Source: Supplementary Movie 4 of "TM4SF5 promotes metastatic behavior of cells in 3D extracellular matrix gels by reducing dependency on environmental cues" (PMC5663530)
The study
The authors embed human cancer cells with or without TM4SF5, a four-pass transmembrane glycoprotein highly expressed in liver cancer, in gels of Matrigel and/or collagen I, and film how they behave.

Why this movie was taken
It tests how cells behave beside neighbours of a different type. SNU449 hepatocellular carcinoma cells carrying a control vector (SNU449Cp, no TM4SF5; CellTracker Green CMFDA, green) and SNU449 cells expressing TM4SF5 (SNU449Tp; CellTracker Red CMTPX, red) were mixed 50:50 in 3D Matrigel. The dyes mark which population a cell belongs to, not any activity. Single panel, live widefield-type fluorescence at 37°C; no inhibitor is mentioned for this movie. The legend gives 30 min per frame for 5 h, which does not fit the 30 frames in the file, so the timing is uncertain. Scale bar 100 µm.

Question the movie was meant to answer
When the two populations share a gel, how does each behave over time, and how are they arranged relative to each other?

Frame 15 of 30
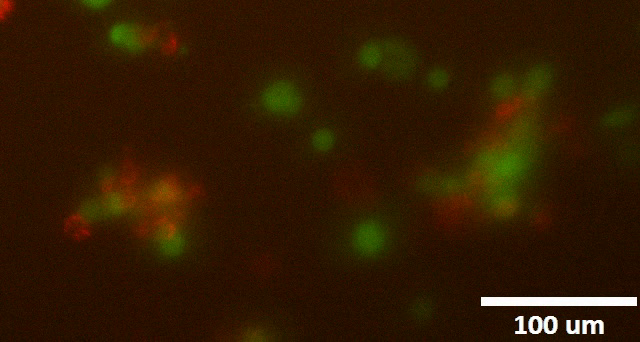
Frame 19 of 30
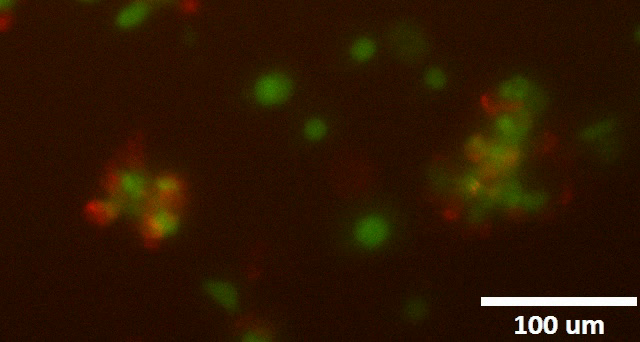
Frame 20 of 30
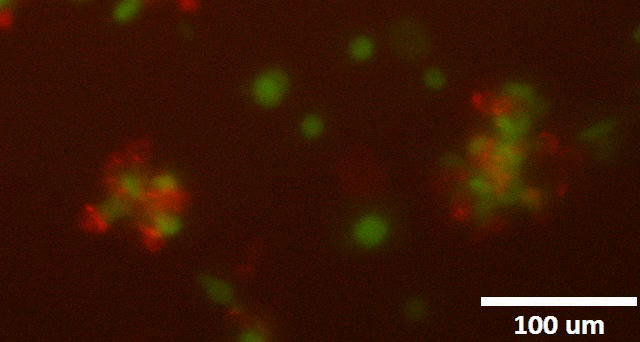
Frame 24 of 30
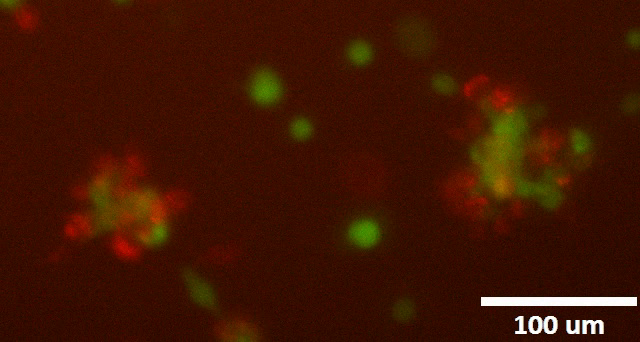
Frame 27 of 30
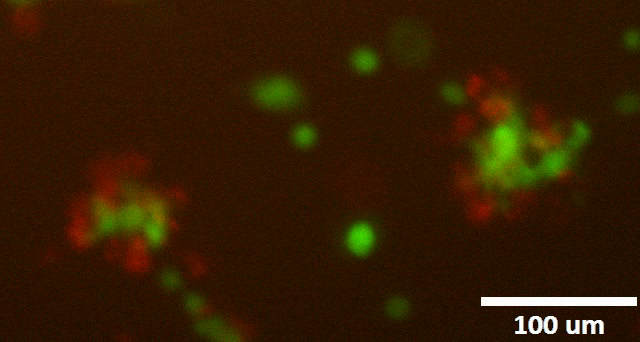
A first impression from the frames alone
The populations aggregate first and sort later: control cells form the core, TM4SF5 cells the rim. Seen: at frame 15 both aggregates are mixed. From about frame 19, and clearly by 24-30, CMFDA control signal becomes a continuous core with CMTPX TM4SF5 bodies as lobes around it, in two aggregates that do not touch. Established: differences in cell cohesion, cortical tension, matrix adhesion or unlike-contact tension can each produce a core and a shell. Inference: one membrane protein in an otherwise shared background may be enough to bias position. The delay suggests cells must first remodel contacts. Matrix-wetting by TM4SF5 cells at the gel interface would explain the order without needing stronger control-control adhesion.

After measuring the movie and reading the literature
Mixed cell clumps later form core and rim
In both cell clumps in one film, liver cancer cells with and without the protein TM4SF5 first heap together mixed, and later the cells with it lie towards the outside; the authors had already reported this end arrangement.

Control cells alone in Matrigel stay mostly single or in small groups. TM4SF5 cells alone crawl together and later throw out radial spikes. The mixed movie shows what happens when they share a gel.

In 2 of 2 aggregates in this one movie, the dyes are intermixed at frame 15 and radially ordered by the end. The depth index goes from -0.02 to 0.44 on the left and 0.09 to 0.28 on the right. Red alone holds 46% then 94% of the left rim, and 39% then 76% of the right.

The details are less tidy than the first reader wrote. A rank test insensitive to brightening reaches p<0.05 in 4 of 5 frames from 26 to 30 on each side, but not at frame 24 on either. The left shows borderline order at 19 and loses it at 20; the right has none at 19, and one early frame (14) was already ordered. Right rim share rises unevenly, its core has a hole, and green there was central from the start. The change shared by both clumps is that red loses the centre.

Optics limit the claim. Focus and green brightness change, and an isolated green cell appears to shrink by a quarter, so green compaction is not shown. Blurring does not abolish the late order. Widefield cannot tell whether red cells remain inside.

The cause is untested: there is no tracking, dye swap, same-genotype mixture or non-adhesive gel. The simplest account is that motile, matrix-engaging TM4SF5 cells settle at and extend from the gel interface, as their spheroids do in collagen. Against outgrowth alone, the right red radius does not grow. Differential cohesion remains a serious rival, because the two populations do not share one background: control cells express E-cadherin, claudin-1 and occludin and TM4SF5 cells do not. The delay need not mean contact remodelling, since TM4SF5 cells alone also gather first and spike later.

The end state is the authors' own result: TM4SF5 cells outside in 15 of 15 foci, with this movie cited, and again in Figure 5A. Figure 4B argues against a dye effect. The nearest independent paper, PMC9343607, shows the same random-to-interface order in breast cancer spheroids, needing adhesive matrix and not E-cadherin; PMC9135276 shows a mixed network before a core and shell.

Verdict: real in two aggregates, mainly already in the source paper, with only the time order left as a small addition.

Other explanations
1) Differential cohesion: about 28% as main driver. For: Figure 1F shows E-cadherin, claudin-1 and occludin in control cells, lost in TM4SF5 cells with more N-cadherin and fibronectin; left green becomes more central. Against: control cells alone aggregate poorly in Matrigel; in 4T1/67NR spheroids E-cadherin did not set position. Untested here.
2) Focus, brightness or projection as whole cause: about 5%. For: checks, and weaker p values after rank transformation. Against: order remains after ranking and blurring, and the Figure 4A still shows the same arrangement.
3) Dye effect: about 2%. Against: in Figure 4B green-labelled TM4SF5 cells lie outside red fibroblasts; not an exact swap, since the partner differs.
4) Late recruitment of new red cells to the rim: about 5%. Total red, left 293, 316, 310 at frames 15, 25, 30 argues against it. Right 242, 291, 303 does rise, so small recruitment there is not excluded; exposure fluctuates.

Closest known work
PMC5663530 (source; opened): same end arrangement and same movie, 15 of 15 foci; time order not plotted.
PMC9343607 (opened), the nearest independent paper: isogenic 4T1/67NR spheroids go from random to invasive cells at the interface and non-invasive cells in the core, then invade; adhesive matrix needed, persistence drives it, E-cadherin does not. Same pattern and order; differs in cells, collagen gel, preformed spheroids and days-long timing.
PMC9135276 (opened): CellTracker-labelled pancreatic cells make a mixed network at 4 h and a core-shell spheroid by 28 h. Same order; no gel, junctional cause suggested.
PMC5537356 (abstract only): repulsion at unlike contacts.
Left as new: only the time order in self-assembling TM4SF5 foci, from 2 aggregates.

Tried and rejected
Blur as whole cause: rejected. Bleed-through: too small. Brightening as whole cause: rejected by rank test, with weaker significance. Shared onset at frame 19: rejected for the right, and only borderline and not sustained on the left. Control cells moving inward in both: rejected for the right, where green was central from frame 13. Green-core shrinkage as proof of compaction: set aside. A check returned nothing; published stills were judged by eye only.

